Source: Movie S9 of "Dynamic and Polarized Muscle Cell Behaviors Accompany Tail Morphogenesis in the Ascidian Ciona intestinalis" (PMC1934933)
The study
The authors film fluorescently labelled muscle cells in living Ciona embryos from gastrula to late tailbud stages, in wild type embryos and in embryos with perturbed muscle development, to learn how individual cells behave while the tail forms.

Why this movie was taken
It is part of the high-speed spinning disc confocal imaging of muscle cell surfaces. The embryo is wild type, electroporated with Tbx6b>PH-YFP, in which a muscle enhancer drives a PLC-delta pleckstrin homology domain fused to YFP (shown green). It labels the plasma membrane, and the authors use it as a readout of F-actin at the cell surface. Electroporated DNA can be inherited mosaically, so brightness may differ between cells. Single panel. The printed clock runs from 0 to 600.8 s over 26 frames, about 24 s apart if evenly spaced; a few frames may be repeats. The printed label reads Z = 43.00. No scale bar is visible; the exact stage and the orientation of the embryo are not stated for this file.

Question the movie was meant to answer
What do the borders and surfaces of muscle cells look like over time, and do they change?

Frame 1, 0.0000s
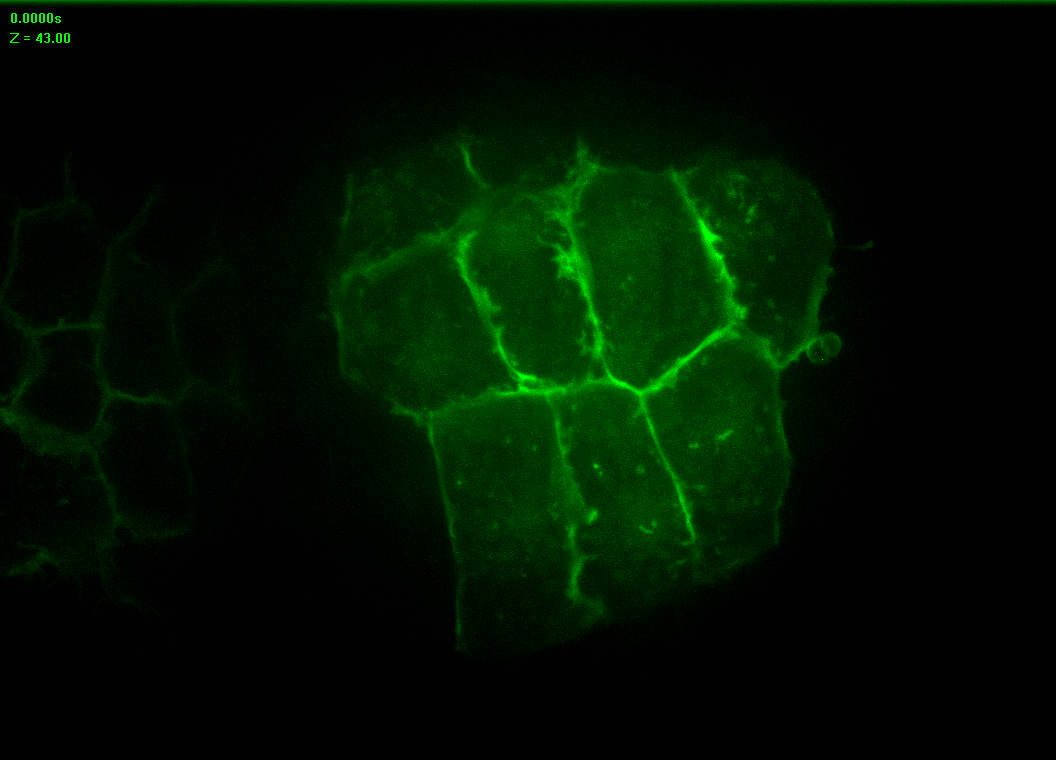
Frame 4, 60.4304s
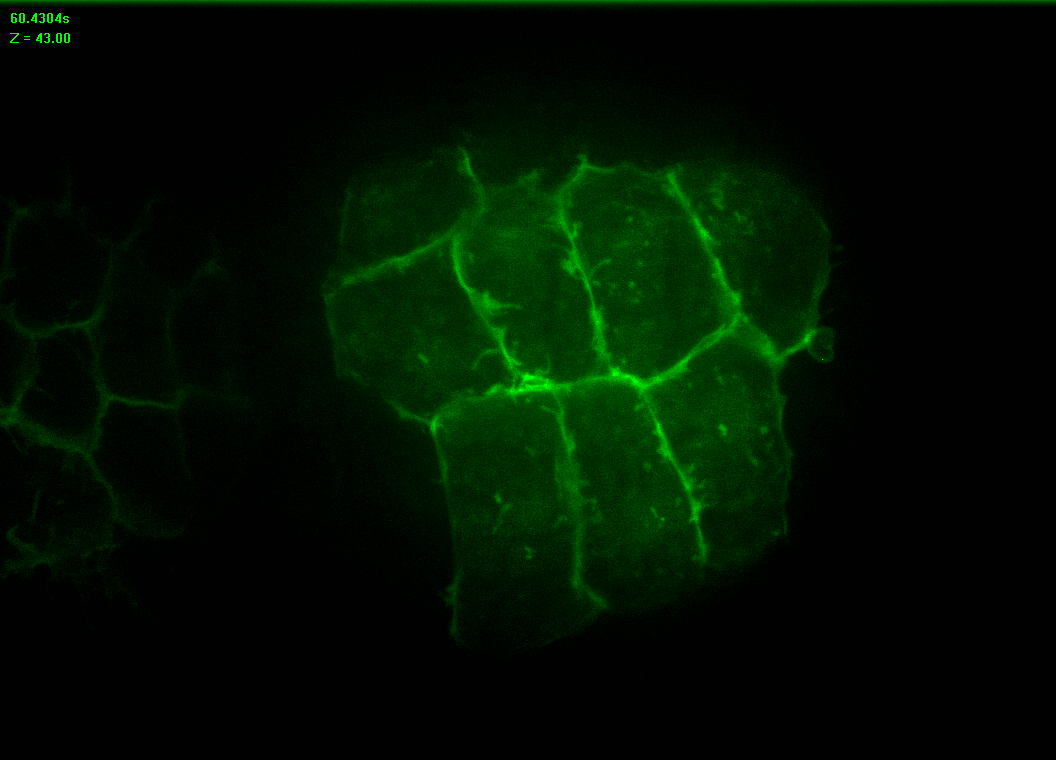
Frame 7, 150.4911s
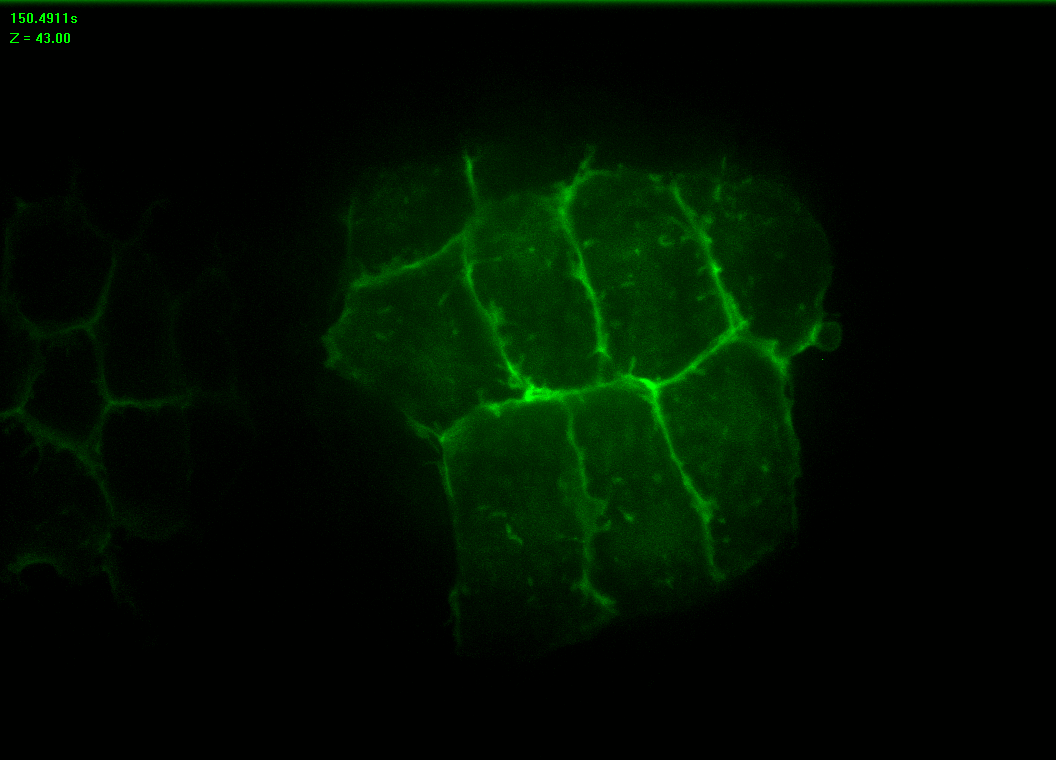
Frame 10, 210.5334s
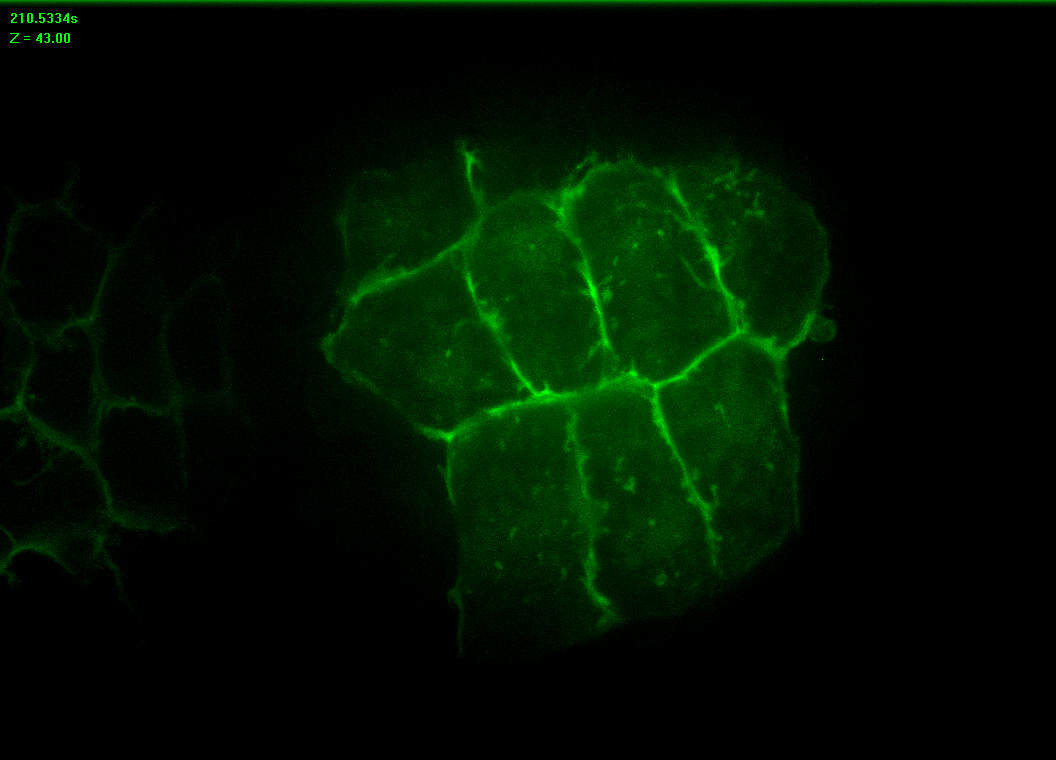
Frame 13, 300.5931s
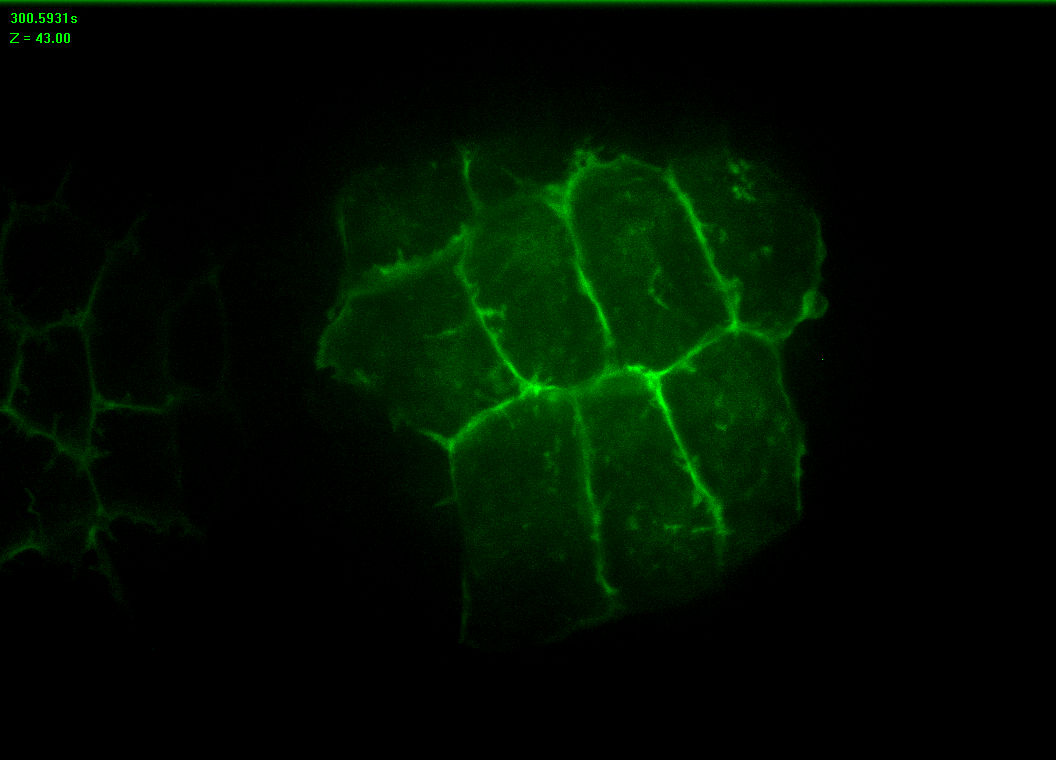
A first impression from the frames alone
The two tiers deform differently: upper-tier borders and the tier junction tilt together while lower-tier borders keep their angle. Seen: the tier junction starts nearly level, with a dip at the second lower-tier border, and becomes straighter and clearly tilted. By eye it turns by roughly 15 degrees; the central upper-tier border turns by a similar or larger amount and the next upper-tier border by somewhat less. The two lower-tier borders keep almost the same angle, while their junction vertices shift toward the end cell that carries the round body. The earlier notes say only that no neighbours exchange. Rigid rotation should turn all borders alike, so this looks like shear or sliding of one tier against the other. Inference: slow tier sliding may be the tissue-scale movement under the rapid protrusions and could precede intercalation. A change in the optical section through a curved, rolling embryo could mimic part of it.

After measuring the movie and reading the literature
Tail muscle sheet turns unevenly, without rows sliding
Over ten minutes in one sea-squirt embryo the seam between two rows of young tail muscle cells tilts by about 13 degrees while three of four borders below it keep their angle, but the rows do not measurably slide past each other, and early bending of the body plus a slight roll is a likelier, though unproven, reason than cells preparing to trade places.

What could not be tested comes first. There is no z-stack, so bending, roll and true shear cannot be separated. The in-plane tests favour none of them: neither a split between rows (p = 0.46) nor a head-to-tail gradient (p = 0.14) is established with seven borders. Everything below concerns one embryo.

The movie shows two rows of muscle cells in a wild-type Ciona embryo, with other labelled cells at the left, probably trunk mesenchyme (inferred). Figure 6E appears to be the same embryo upside down, labelled neurula. If so, ventral is up in the movie.

The borders named by the reader do behave as reported. Over 21 distinct frames the seam tilts 12-14 degrees, the central upper border about 13 and the next 8-10, while three of four lower borders change by 0 to -4. An artificial 13 degree rotation was recovered in nearly every border, including lower ones, so this is not a tracking failure. Straight chords give smaller values, 10, 10 and 6.

The rows are not cleanly different. The anterior upper border barely turns (+2; +6 by chord) and the posterior edge of the lower row turns 13-17. Nor do the rows slide: one offset along the seam grows by 14 pixels, another shrinks by 5, and net slip is about 3 pixels on cells about 90 wide. Lower vertices shift toward the end cell, but upper ones do too.

My preferred reading, at about 45%, is early body bending with some roll. The left-hand cells turn the opposite way, about 9 degrees by hand and 5 by flow. With ventral up, the two ends flex ventrally, as ascidian tails do. Several measurements oppose it: posterior border D2 stays still, neighbours U2 and D1 differ by 8-16 degrees, and the trunk has turned only 1.6 degrees halfway through, when much of the seam tilt is done. A single rigid 3D rotation with assumed depth predicts less turning below than above, but only by 2-3 degrees. Shear inside the lower row remains possible, but its affine fit is poor and it lies on the receding flank.

It does not repeat in the one movie that could be tested. In S8, all six tracked lines turn together in the first ten minutes; over thirty they diverge, partly through bad tracks.

The paper reports embryo rotation, minor early refinements and no intercalation. New here are only the per-border angles and the lack of slip. Sliding and coming neighbour exchange are not supported.

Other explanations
1. One rigid 3D rotation of a curved embryo: about 25% as sole cause. With assumed ellipsoids the better shapes fit with rms 7.9-8.7 px, as well as a global affine (8.4) and better than 2D rotation (11.2); predicted turns are upper 6.5-7.3, lower 3.7-5.0. Against: the predicted gap is only 2-3 degrees, it misses D0-D2 near zero and DR at +9 to +17, and it does not give the opposite trunk turn. Depth was assumed.
2. In-plane rigid rotation alone: about 2%; it should turn all borders equally and the control shows that would be seen.
3. True in-plane shear within the lower row: about 15%. Lower affine stretches 1.04/0.92 (flow) or 1.12/0.88 (manual) against 0.98/0.97 or 0.99/0.96 above. Against: poor lower fit (rms 9-18 px), steep flank, DR turns with the seam.
4. Coherent sliding towards neighbour exchange: about 3%. Net slip about 3 px; no exchange seen at the tracked borders.
5. Tracking, bleaching or repeated frames: about 3%.
Remainder: mixtures I cannot separate.

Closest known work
Nearest: PMC1934933 (source, opened): rotation with tail extension, curling, minor neighbour refinements, no intercalation. Left as new: only the per-border angles and the absence of slip over 10 min in one embryo.
PMC8718802 (Ascidiella table, passages opened): tail begins to bend ventrally at initial tailbud; same tissue motion, other species, no muscle-border measurements.
PMC10054466 (passages opened): cites Lu et al. 2020 (not opened) for Ciona tail bending driven by asymmetric notochord contractility and epithelial proliferation; different tissue.
PMC8688927 (passages opened): muscle nuclei and helical myofibrils in larvae; no shear between rows in the passages read.

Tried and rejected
Tier sliding: about 3 px net, rejected. Whole-embryo in-plane rotation: rejected. Single 3D roll: explains sign, not size. Per-row affine strain: fits too poor to lean on. Tier split and head-to-tail gradient: neither passes an exact permutation test, with only 6-7 borders. First S8 tracking run returned nothing; repeated with patch matching, where BCb is captured by PQt. S8 frames 1-21 inspected by eye only. Late flow slips a few pixels in S9, so frames 1 and 25 were also read by hand. Six trunk vertices are hand-read.

